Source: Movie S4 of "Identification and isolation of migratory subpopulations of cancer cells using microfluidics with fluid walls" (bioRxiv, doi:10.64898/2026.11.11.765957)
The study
The authors print dumbbell-shaped circuits of culture medium under immiscible FC40 oil in a Petri dish: two chambers (1.8 x 1.8 mm) joined by a narrow conduit (1 mm long, 0.2 mm wide). About 500 PC3-eGFP human prostate cancer cells are seeded in serum-free medium in the right chamber. After about 3 h for attachment, medium with 20% foetal bovine serum, used as chemo-attractant, is added to the left chamber. Cells are then imaged live.

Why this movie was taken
To show automated outlining of single cells with a custom-trained Cellpose-SAM model. Three dumbbells from three experiments are stitched one above another. The grey image appears to be phase contrast; faint lines are the circuit edges. Coloured outlines are software overlays, not fluorescence: green marks one cell of interest per dumbbell, purple all other segmented cells. Images are hourly; the printed clock runs from 1 h to 60 h. Scale bar 1 mm.

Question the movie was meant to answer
Can individual cells be outlined over time, and how do the position and shape of the green-outlined cell and the other cells compare?

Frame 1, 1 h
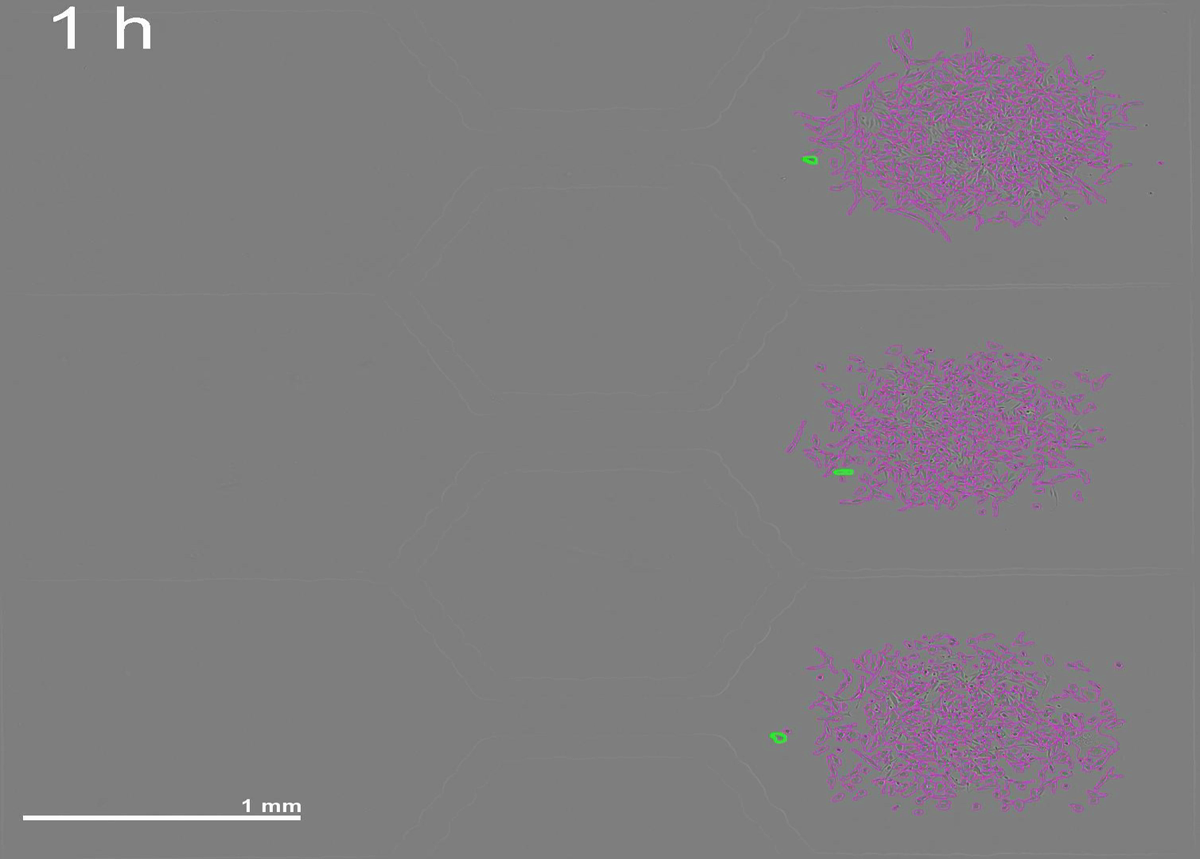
Each dumbbell holds PC3 prostate cancer cells at one end of a serum source-and-sink circuit. Serum proteins and lipids should diffuse from the far chamber through the conduit, giving the cells a graded cue. In other work, growth factors and lysophospholipids in serum act through surface receptors to bias Rac- and PI3K-driven actin protrusion, while integrin adhesions give traction and myosin II retracts the rear. Serum also speeds division and can raise PC3 motility without giving it direction (PMC4484447), so spread toward the conduit would not by itself prove chemotaxis.

At 1 h the cells have attached and many have already spread: most outlines are elongated or spindle-shaped, with a few compact ones. They form a dense island in each seeded chamber, while the conduits and serum chambers contain no visible cells. Large proteins probably need hours to diffuse 1 mm, so the gradient is likely still forming, and the ragged island edges may largely reflect seeding.

The tracked cells all lie on the conduit-facing side but differ. One is compact at the island's edge, one is elongated just within the margin, with other cells ahead of it, and one is compact and already about 0.15 mm beyond its island. Some cells in the crowded centres lack outlines, so contours there undercount the population. Distances here are scaled to the 1.8 mm chambers, because the picture is squashed crosswise and its printed bar would make each chamber only about 1.4 x 1.0 mm.

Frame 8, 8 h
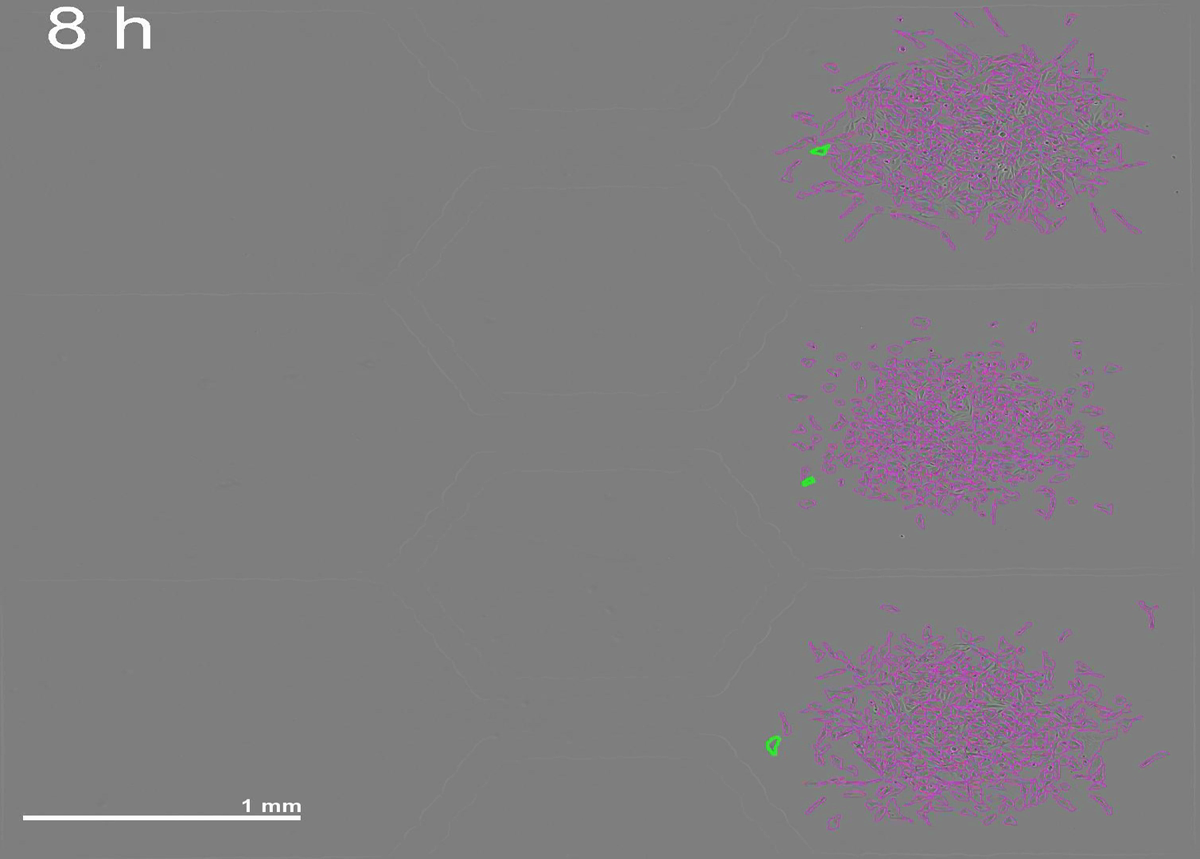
The cells are exploring and dispersing, but do not yet share a direction. Individual cells now fringe each island on several sides, including away from the serum, while the conduits stay empty. Such outward scatter fits random motility into open substrate, perhaps aided by contact inhibition, and does not require a sensed gradient.

The tracked cells separate shape change from travel. One stays beside its margin until about 3 h, then advances in bursts of 40-70 µm/h with a pause at 5-6 h, ending about 0.17 mm closer to the conduit and outside the dense island while remaining compact or modestly elongated. The repeated serumward bursts suggest a front-rear axis that survives a pause; chemotaxis is possible but unproven in one cell. The cell already ahead of its island branches at 2-4 h, contracts, elongates at 6 h, forks again at 7 h and is compact by 8 h, with little net progress. Competing Rac-driven protrusions followed by myosin-driven retraction probably explain this. The third cell wanders slightly back from the conduit, and neighbours now lie ahead of it.

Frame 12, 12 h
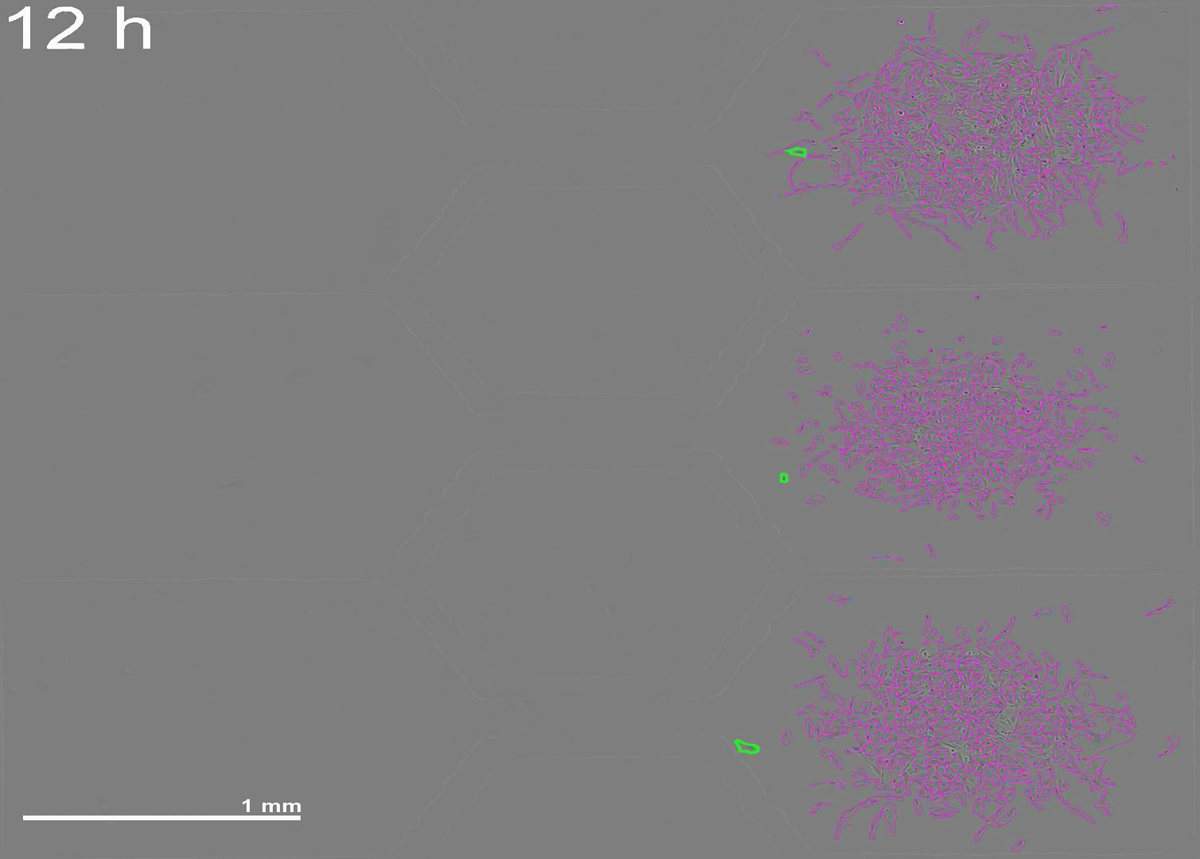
All three tracked cells now move toward the serum side, each gaining about 0.12 mm in 4 h (near 30 µm/h). Their routes differ. The leading cell, stalled earlier, makes no axial progress until 9 h while it draws in from a tall crosswise shape to a rounder one and slides sideways. At 10 h it points along the conduit as it takes its first long step, about 70 µm, then continues unevenly, its front about 0.1 mm from the conduit entrance by 12 h. Realignment together with travel suggests that one Rac-driven front has won over competing protrusions, with myosin II drawing in the rear. The former wanderer reverses its drift, narrows at 9-10 h and tapers toward the conduit by 12 h. The third advances until 11 h, stretches crosswise, then compacts and slips back slightly, perhaps repolarising.

Serum components have had longer to diffuse, so gradient sensing is more plausible. However, other cells still fringe every side of the islands and the conduits remain empty. Three selected cells cannot separate chemotaxis from persistent outward migration.

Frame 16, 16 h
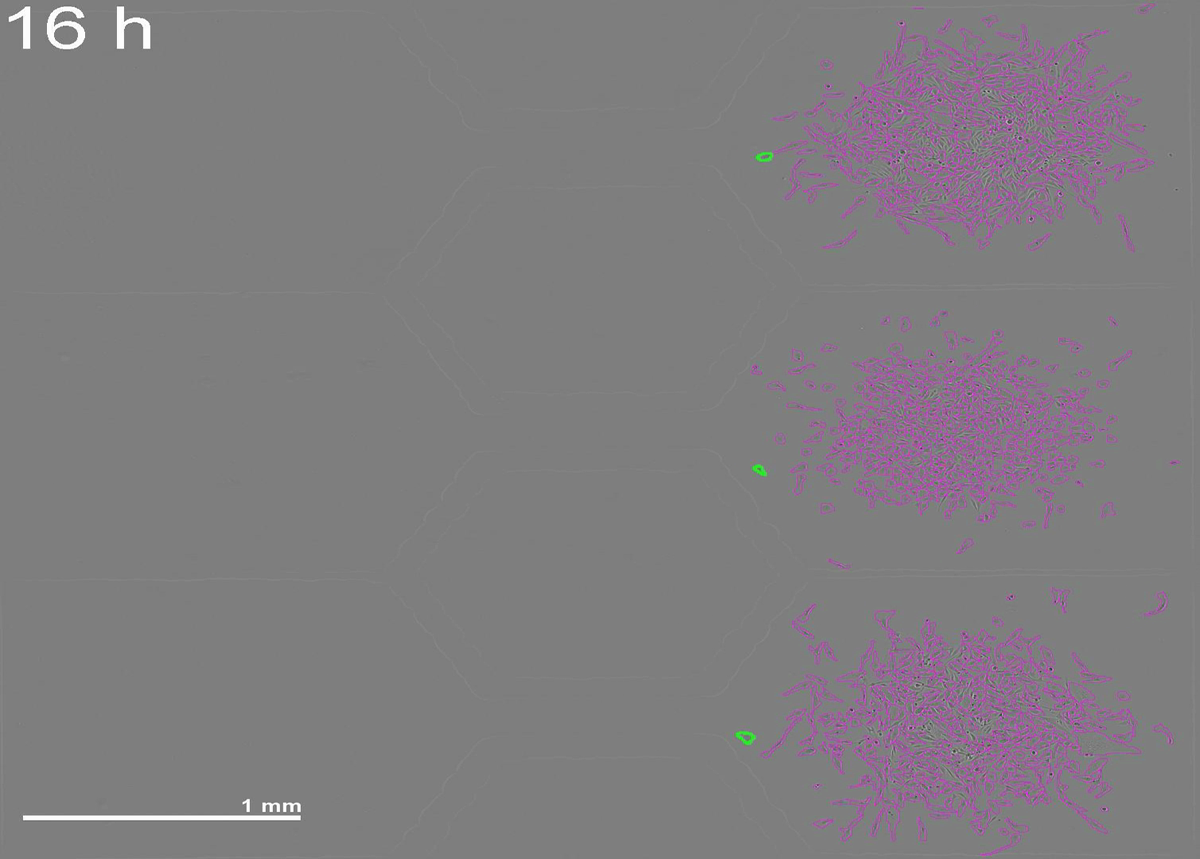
The cells show that reaching out and moving are separate steps. The leading cell, nearest the conduit, throws a thin process toward the serum side by 13 h. The whole outline spans about 0.25 mm at 14 h and is still extended at 15 h, but is compact again by 16 h with almost no net progress. Actin, probably with microtubule support, can extend such a process, but without firm front adhesion myosin II pulls it back rather than drawing the body forward. The outline may also have missed a very thin remnant.

The other two travel. The former wanderer keeps advancing each hour, takes its longest step as it elongates toward the conduit at 14 h, then shortens while still moving, gaining about 0.16 mm and passing its neighbours. The cell that slipped back resumes steadily at about 30 µm/h while staying small, supporting repolarisation. Elongation therefore does not predict speed.

Some other cells also extend on the conduit-facing margins, but fringes persist elsewhere and the conduits remain empty, so directed recruitment is still unproven.

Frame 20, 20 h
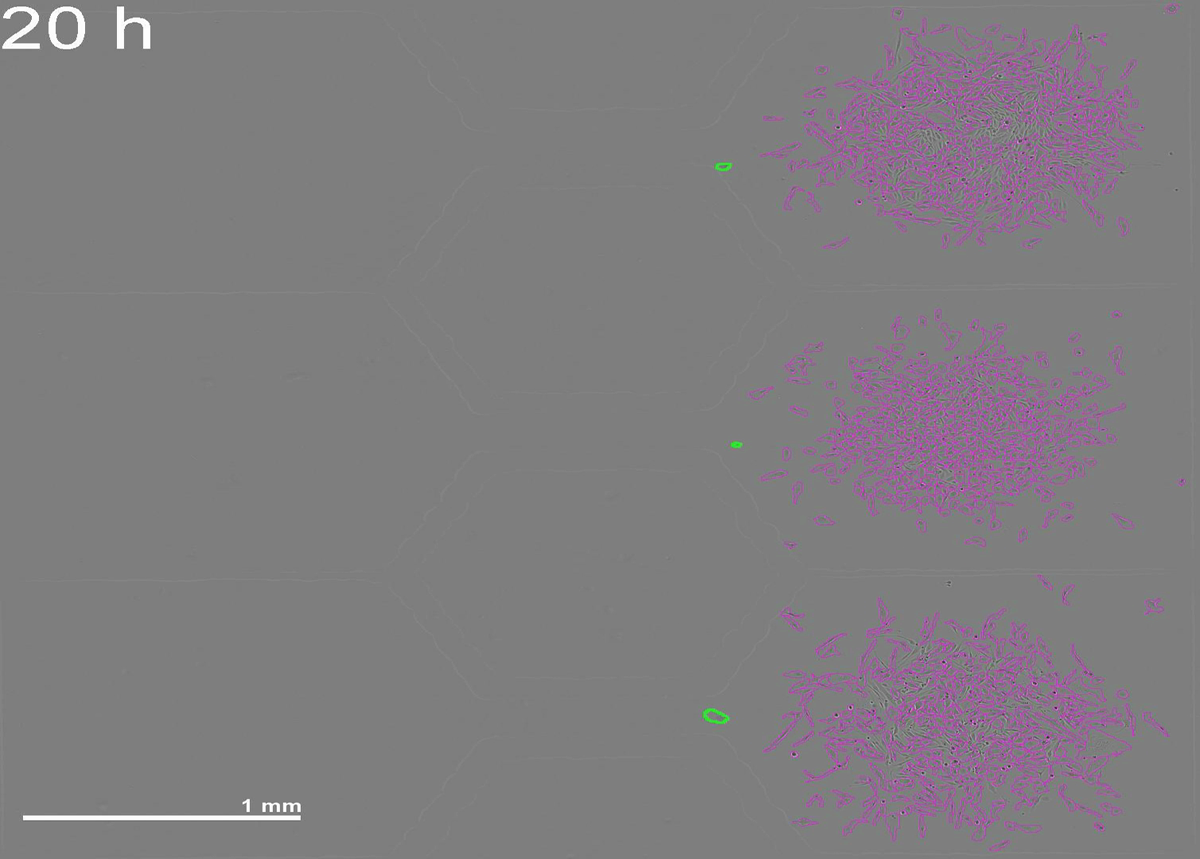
All three tracked cells now behave as persistent migrators converging on the conduit mouths. Each covers about 0.2 mm in 4 h, or roughly 50 µm/h, faster than in the previous interval. The leader, whose long process failed to pull it forward, now travels: it elongates obliquely at 17 h, then advances and reaches the conduit threshold by 20 h with a broader outline. A wider, better-anchored lamellipodium probably now turns Rac-driven protrusion into traction. The former wanderer makes the most axial progress, nearly 50 µm/h, and stays short throughout, while the other two spend as much of their path moving sideways. The smallest cell briefly stretches at 18 h and is compact again by 19 h, yet keeps advancing.

The leader and the small cell turn inward from the side of the funnel toward its opening. A steepening serum gradient could steer them, but the cells cannot cross the fluid walls, so confinement could produce the same route. Their neighbours mostly lag and fringes persist on all sides, so these chosen cells do not represent the population.

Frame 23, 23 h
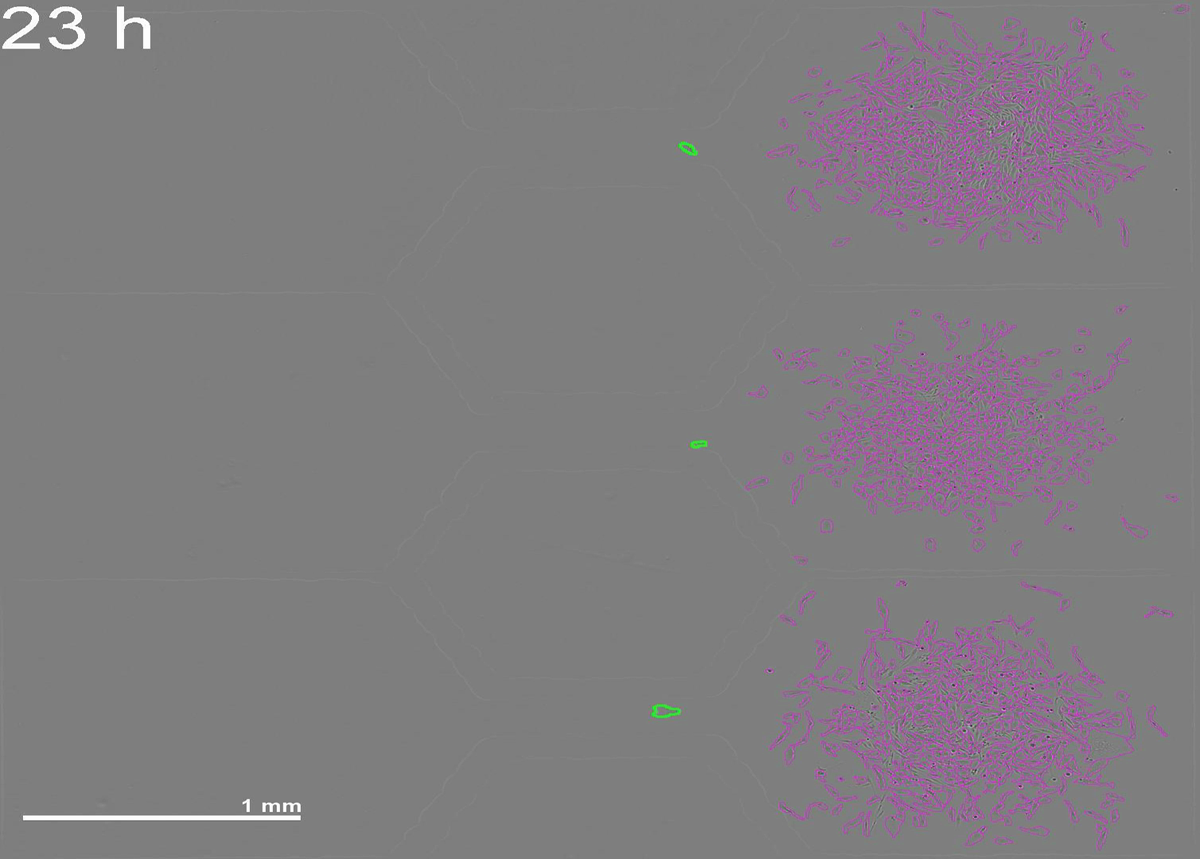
All three tracked cells now enter their conduits and speed up, while no neighbour follows. They average about 65-80 µm/h, above the roughly 50 µm/h of the previous interval. The leader is fastest and accelerates each hour, ending well inside the conduit. It stretches at 22 h, and by 23 h has a broad, lobed serum-facing end and a narrow rear, as expected if Rac-driven protrusion at the front is coupled to myosin II retraction behind. The former wanderer turns oblique, in line with its curving path into the mouth. The small cell stays compact until 22 h, then elongates along the conduit during its fastest step.

Serum diffusing between two large chambers should form its steepest gradient in the narrow conduit, so stronger directional sensing could explain the faster travel. Higher serum alone could also raise speed (chemokinesis). The conduit is several cell widths across, so tight squeezing is unlikely. The islands still fringe on all sides, so these three remain exceptions.

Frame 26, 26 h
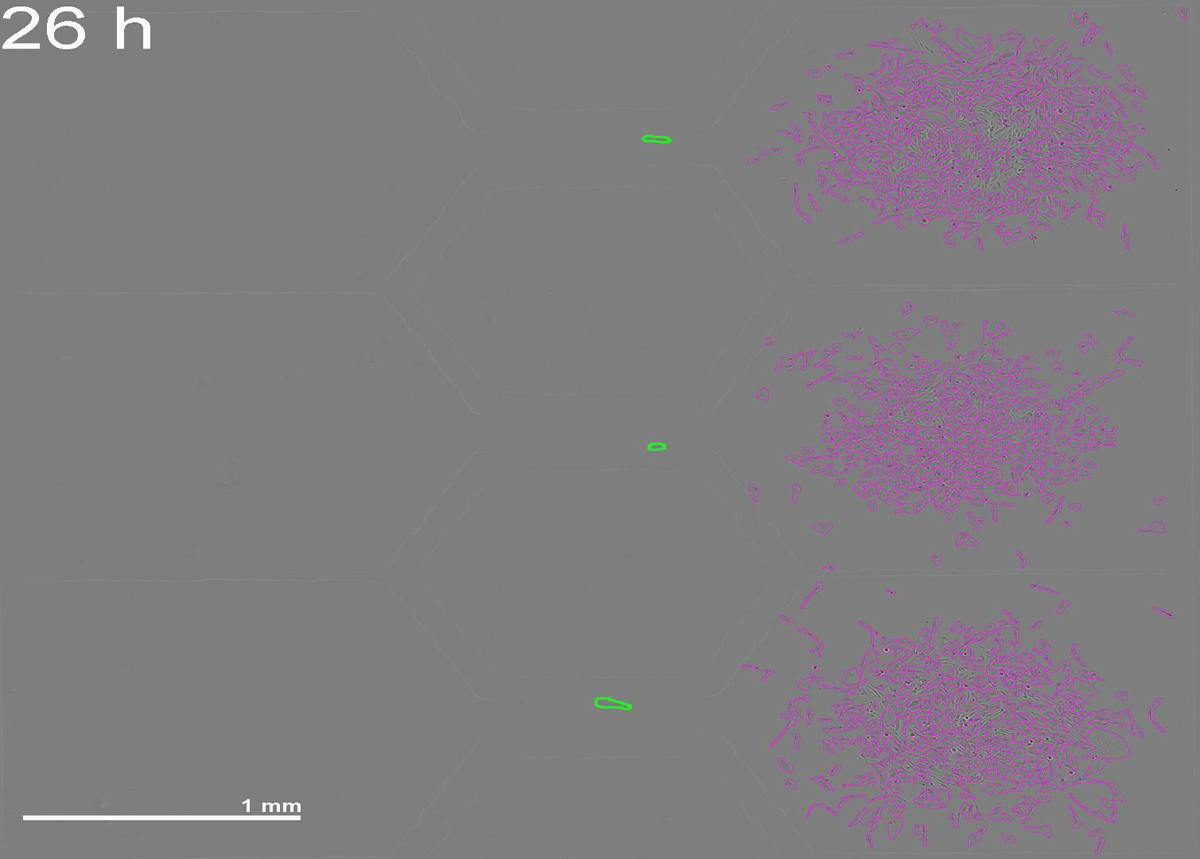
The tracked cells stay polarised toward the serum as they travel through the conduits, but they no longer accelerate together. The leader keeps its pace, about 75-100 µm/h, and is near mid-conduit by 26 h. Its front becomes multi-lobed at 24 h and a broad, crosswise fan with a tapering rear at 25 h; it then stretches to about 0.18 mm along the conduit. Probably several Rac-driven lobes merged into one lamellipodium, which pulled ahead before myosin II drew in the rear. The former wanderer straightens from oblique to axial and lengthens, yet moves at only about 55-60 µm/h. The small cell stays compact and slows from about 90 to 50 µm/h.

These differences weaken a simple link between entering the conduit and speeding up. Individual adhesion or contractility cycles probably matter too.

In the leader's chamber, a neighbour near the funnel wall has probably divided. It is spindle-shaped at 22 h, rounded and refractile at 23-24 h, a joined pair by 25 h and two separate spread cells at 26 h, as expected for mitotic rounding, cleavage and respreading. No other cell has entered a conduit.

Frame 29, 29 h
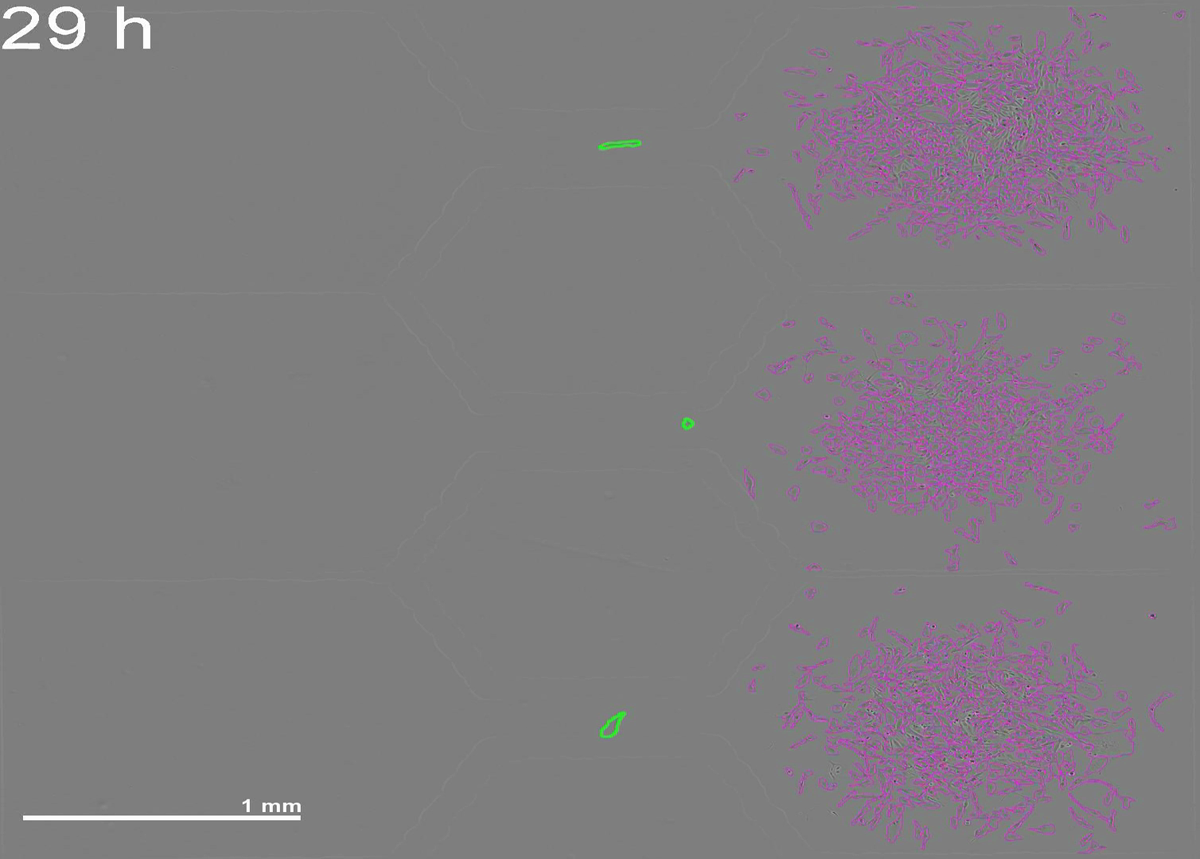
The three tracked cells now part ways, showing that motility and direction can uncouple inside the conduit. The small cell reverses, moving back toward its seeded chamber at about 45, then nearly 90 µm/h, as fast as its best advance, and swinging sideways across the conduit in the last two hours. Its motility machinery still works, but its front-rear axis has flipped. Spontaneous repolarisation, weak gradient sensing or receptor desensitisation could explain this. By 29 h it is compact and slightly crosswise, in line with its sideways path, so it has not rounded up as a dividing cell would.

The leader broadens its serum-facing end at 27 h while gaining about 55 µm, then contracts into a lobed form and loses that gain. By 29 h it is oblique and has shifted more than half the conduit's width sideways. Probably its dominant front broke into competing protrusions before a new axis formed.

The former wanderer alone persists, at roughly 60 µm/h while lengthening to about 0.2 mm, perhaps because its rear detaches slowly. A few neighbours now approach the funnels, but none has entered a conduit.

